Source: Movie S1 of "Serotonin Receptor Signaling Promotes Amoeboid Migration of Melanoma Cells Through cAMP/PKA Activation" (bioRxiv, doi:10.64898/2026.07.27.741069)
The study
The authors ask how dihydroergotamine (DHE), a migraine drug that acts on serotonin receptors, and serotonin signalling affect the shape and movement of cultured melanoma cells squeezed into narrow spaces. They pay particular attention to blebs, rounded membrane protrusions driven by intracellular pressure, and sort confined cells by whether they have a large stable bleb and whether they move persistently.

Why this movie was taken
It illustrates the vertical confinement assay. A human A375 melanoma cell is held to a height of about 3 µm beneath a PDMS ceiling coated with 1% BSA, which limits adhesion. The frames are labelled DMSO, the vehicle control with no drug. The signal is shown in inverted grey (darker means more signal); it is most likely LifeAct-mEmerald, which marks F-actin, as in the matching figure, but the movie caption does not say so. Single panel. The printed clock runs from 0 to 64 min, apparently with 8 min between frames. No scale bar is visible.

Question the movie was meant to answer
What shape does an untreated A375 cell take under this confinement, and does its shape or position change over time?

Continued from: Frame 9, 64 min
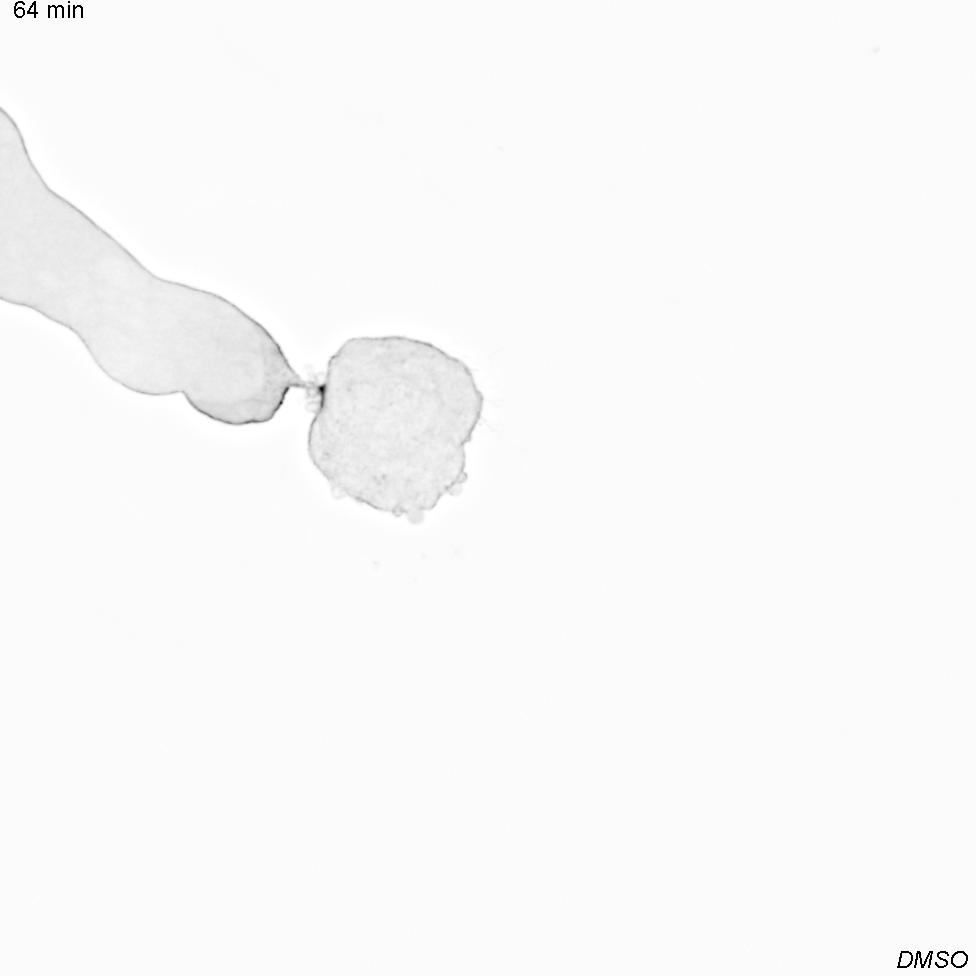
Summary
A confined A375 cell works as a pressurised bag. Myosin II tension in its actin cortex raises pressure, cytoplasm pushes membrane out where the cortex yields, and new cortex forms beneath. That mechanism comes from other work, where actin also flows from the bleb tip to a myosin-rich neck (PMC4522647, PMC8253594); the movie shows actin (if LifeAct) and shape.

Already at 0 min the cell has one large, smooth bleb joined by a neck to a rougher body. From 0 to 48 min, faint-edged bulges beyond actin arcs keep appearing at the bleb's far end, but on changing sides. The bleb bends (16 min), straightens (24 min), bends again (32 min), turns crosswise (40 min), folds (48 min) and swings round again (56 min), ending more than 90° from its starting direction. The neck collapses from a broad tube (0 min) to a pinch (8 min) and stays narrow, varying in length and usually carrying dense actin. The body follows, first along the original axis and by 64 min sideways after the turned bleb, for a net shift of about one body diameter. Its small blebs come and go.

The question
This untreated cell takes a two-part shape: one large bleb, about twice the area of the body while fully in view, connected by a narrow neck. That arrangement persists in every frame from 0 to 64 min, while the bleb's outline and direction change strongly (compare 16, 32, 48 and 64 min). The cell's position changes too: the body advances bleb-first along a path that turns, about 1.4 body diameters in all for a net 0.9.

For this cell, the movie answers clearly that both shape and position change. It supports continued movement more than a fixed direction, and no scale bar gives speed. From 56 min the tip is outside the field, so bleb length and area at 64 min are unknown. The file continues to 120 min, beyond the frames noted here: the body speeds up, covering about 2.7 diameters between 80 and 112 min, and the bleb, still present, reverses its sideways direction more than once. One control cell cannot show what is typical or any drug effect.

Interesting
1. Bleb tip steering. New bulges switch flanks, and the 56 min turn follows the flank that bulged at 48 min. Local cortical weakness may steer the cell, but earlier bulges did not always predict direction. Confidence: moderate for switching, low for steering. Test: image membrane, actin and ezrin every few seconds, then ablate cortex on one flank.

2. A narrow neck as a bottleneck. The neck narrows to a dense actin focus by 8 min. The broader contact at 16 min is crossed by a continuous actin line, so it looks like body and bleb pressed together rather than a reopened channel. In other confined A375 cells the neck slows, but does not stop, diffusion of a photoconverted protein between bleb and body (PMC4522647). Confidence: high for narrowing, low for an actively regulated valve, since stretching could also thin it. Test: image myosin II and photoconvert a cytoplasmic tracer while the neck changes; inhibit myosin locally.

3. The body as drag. The probable nucleus stays in the body, and fine fibres trail behind it at 8 and 48 min despite BSA. In other A375 cells the leader bleb generally excludes the nucleus and drags the body along (PMC4522647). Nuclear friction or weak contacts could hold the body back and let the bleb pivot. Confidence: low. Test: label nucleus and adhesions, then compare enucleated cells and less adhesive coatings.

